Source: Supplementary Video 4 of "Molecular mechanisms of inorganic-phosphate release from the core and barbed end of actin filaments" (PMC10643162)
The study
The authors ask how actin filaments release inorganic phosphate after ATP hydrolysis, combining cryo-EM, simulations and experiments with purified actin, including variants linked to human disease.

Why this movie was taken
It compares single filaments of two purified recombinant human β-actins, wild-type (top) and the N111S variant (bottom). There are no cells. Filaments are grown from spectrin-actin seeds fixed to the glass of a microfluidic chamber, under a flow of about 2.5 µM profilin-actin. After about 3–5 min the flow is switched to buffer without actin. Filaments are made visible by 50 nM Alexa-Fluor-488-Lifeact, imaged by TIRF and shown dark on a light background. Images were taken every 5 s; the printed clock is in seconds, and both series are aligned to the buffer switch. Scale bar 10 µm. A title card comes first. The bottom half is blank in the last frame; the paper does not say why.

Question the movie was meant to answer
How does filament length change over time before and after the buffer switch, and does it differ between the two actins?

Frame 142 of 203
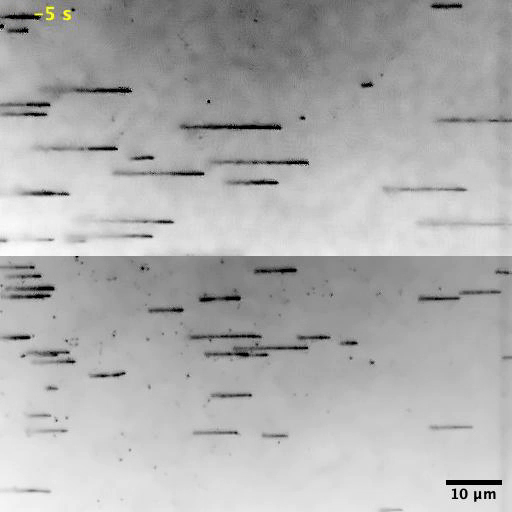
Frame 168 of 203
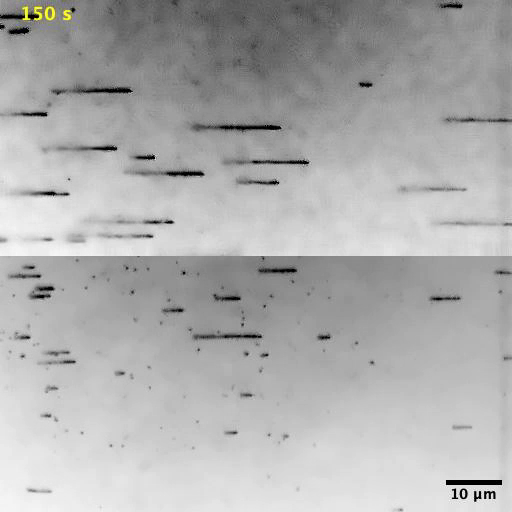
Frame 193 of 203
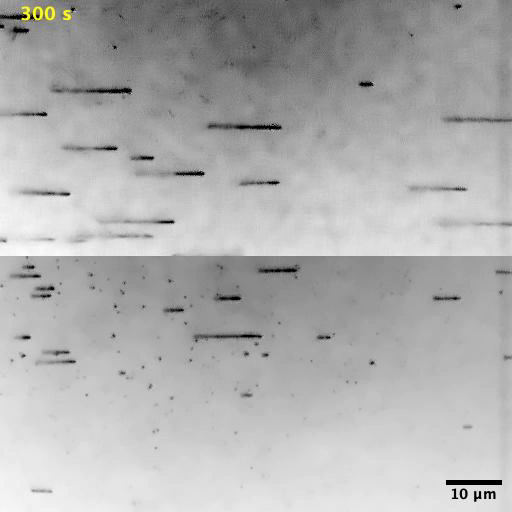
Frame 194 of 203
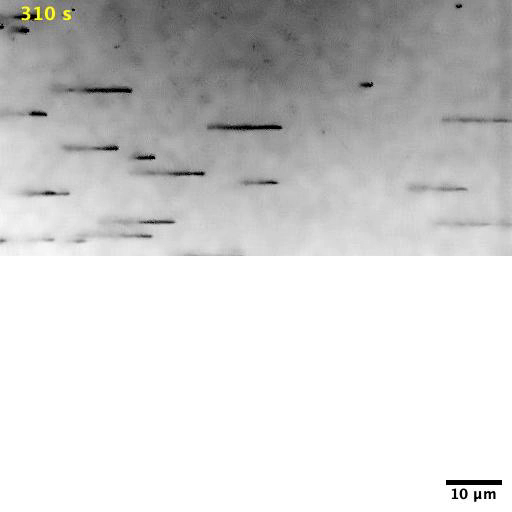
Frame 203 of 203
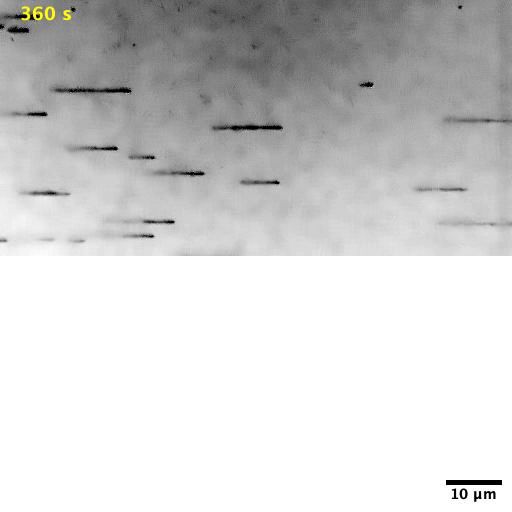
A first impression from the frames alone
N111S sheds subunits faster than fully aged wild type, so phosphate content alone may not explain it. In the frames, mobile N111S ends lose about 12-18 subunits per second soon after the switch. The wild-type filament whose block was lost near 100 s retreats at only about 7-8 per second, although its subunits are by then over 300 s old and should be mostly ADP-actin. If early phosphate release were the only difference, aged wild type should reach the N111S rate. The inference is that N111S may also weaken ADP-subunit contacts at the barbed end. The aged reference is a single filament, and chambers could differ in profilin, salt or Lifeact occupancy.

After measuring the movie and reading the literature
N111S actin shrinks twice as fast, already tabulated
Moving ends of actin filaments with the N111S change lose subunits about twice as fast as even an old normal filament, so early phosphate loss alone probably does not explain their speed; the source paper already measured and tabulated this difference without interpreting it.

The test that would settle this, both actins fully aged in one chamber with and without saturating phosphate, is not in the movie or in what I read of the paper. What follows is a rate comparison between separate runs.

A newly grown actin filament ends in subunits that still hold phosphate and let go slowly. As phosphate escapes, shortening speeds up until only ADP subunits remain. If N111S only released phosphate early, old wild-type filaments should catch up.

The one filament that tests this does not. It is flat until about 90 s, then shortens at 7.2 subunits per second, equally in both halves, when its subunits are about 315-600 s old (inferred). Six other wild-type filaments give 4.8-7.5 in long windows. In fixed windows within 100 s, 9 of 19 N111S filaments are clearly faster than that reference, against 1 of 10 wild-type filaments. The other ten N111S are paused, slow or too noisy, so the claim covers mobile ends only; those move at about 11-18 per second. Artificial ends of known speed placed on the real background are recovered well enough to separate 6.5 from 15.

Several measurements go the other way. After 100 s most N111S ends stop, and one that kept moving fell from 16.5 to 6.3. Another paused and restarted at 13.5-17.7, at an inferred age of 280-370 s. Some short wild-type windows read 9-11. The paper's N111S curve ends at 100 s.

Phosphate alone is an unlikely cause. With the paper's constants, a shared ADP rate of 14.7 would make the old wild-type end move at about 11, rising to 14 (inferred). Published work with ADP-grown wild-type filaments, without Lifeact, found 5.8. A preparation difference cannot be excluded. Nor is weaker bonding shown: the core structure of N111S looks close to wild type, and its barbed end has not been solved there.

The number is not new. Figure 5d lists ADP off-rates of 6.601 and 14.709 per second, and Methods and a legend call N111S about 2.2 times faster. The nearest other paper, PMC3181223, has the assay and the wild-type rate but no mutant. What remains is an unstated reading: the Discussion explains N111S by phosphate and offers it as a tool for the ADP-Pi state, while the table suggests a second effect at the filament end. That is a useful footnote, not a discovery.

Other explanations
1. Wild type still holds ADP-Pi, so phosphate explains the gap. For: literature release constants go down to 0.002/s. Against: no acceleration in y5 between halves; flattened pooled curve; 5.8/s in ADP-grown filaments. 0.07.

2. Preparation or chamber differences (profilin carry-over, salt, temperature, protein quality). For: separate recordings, spotty N111S background; profilin speeds ADP ends. Against: same stated buffers with no profilin in the wash, pooled over 12 and 6 experiments; both constructs come from the same C272A template. Not testable here. 0.12.

3. Micro-pauses or light damage slow the old wild-type filament. For: y5 was imaged ~430 s before moving; the authors accept photo-induced pauses. Against: its two halves are equal; Lifeact-free published rate is similar. 0.06.

4. The fast N111S rate is transient and its aged rate is near wild type. For: y432 at 6.3 after 100 s, y288 slower on average (9.0), most others stop. Against: y427 restart; y288 at 12.9 (6.9-19.2) in its last stretch. 0.10.

5. Scale, clock or tracking error. Against: synthetic ends recovered; scale is shared. 0.02.

The probabilities are judgements and the rivals can overlap.

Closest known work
PMC10643162 (source; opened): same actins, same assay, pooled and tabulated as ADP off-rates. Left over: the explicit reading that phosphate is not the whole story, and the slowing of N111S after 100 s.

PMC3181223 (Jégou 2011; opened, passages): same kind of assay with wild-type muscle actin; ADP rate 5.8/s, ageing control, pauses excluded, profilin effect on ADP ends. No mutant.

PMC2657152 (opened by word search only): no match for N111, N113 or Asn111.

PMC9646518 and PMC13703239: openings only, not used as evidence.

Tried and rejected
- Threshold edge tracking: too noisy for waving ends and caught background spots; replaced by slanted-edge fits.
- First slanted-edge run: speed range cut off growth, so growth windows are unusable. The growth re-fit in a check also hit its lower limit, so ages come from the a check length tracks and are inferred.
- Windows chosen by eye favour mobile stretches; a fixed-window count of all 19 and 10 filaments was therefore added.
- Breakage steps seen in kymographs (y103, y291, y430; late parts of y266, y348, y354) were not read as shortening; y160 was used only before it disappeared.
- A chamber-wide change near 100 s in the N111S half: no clear change in brightness, frame differences or lateral waving, a weak test of flow.

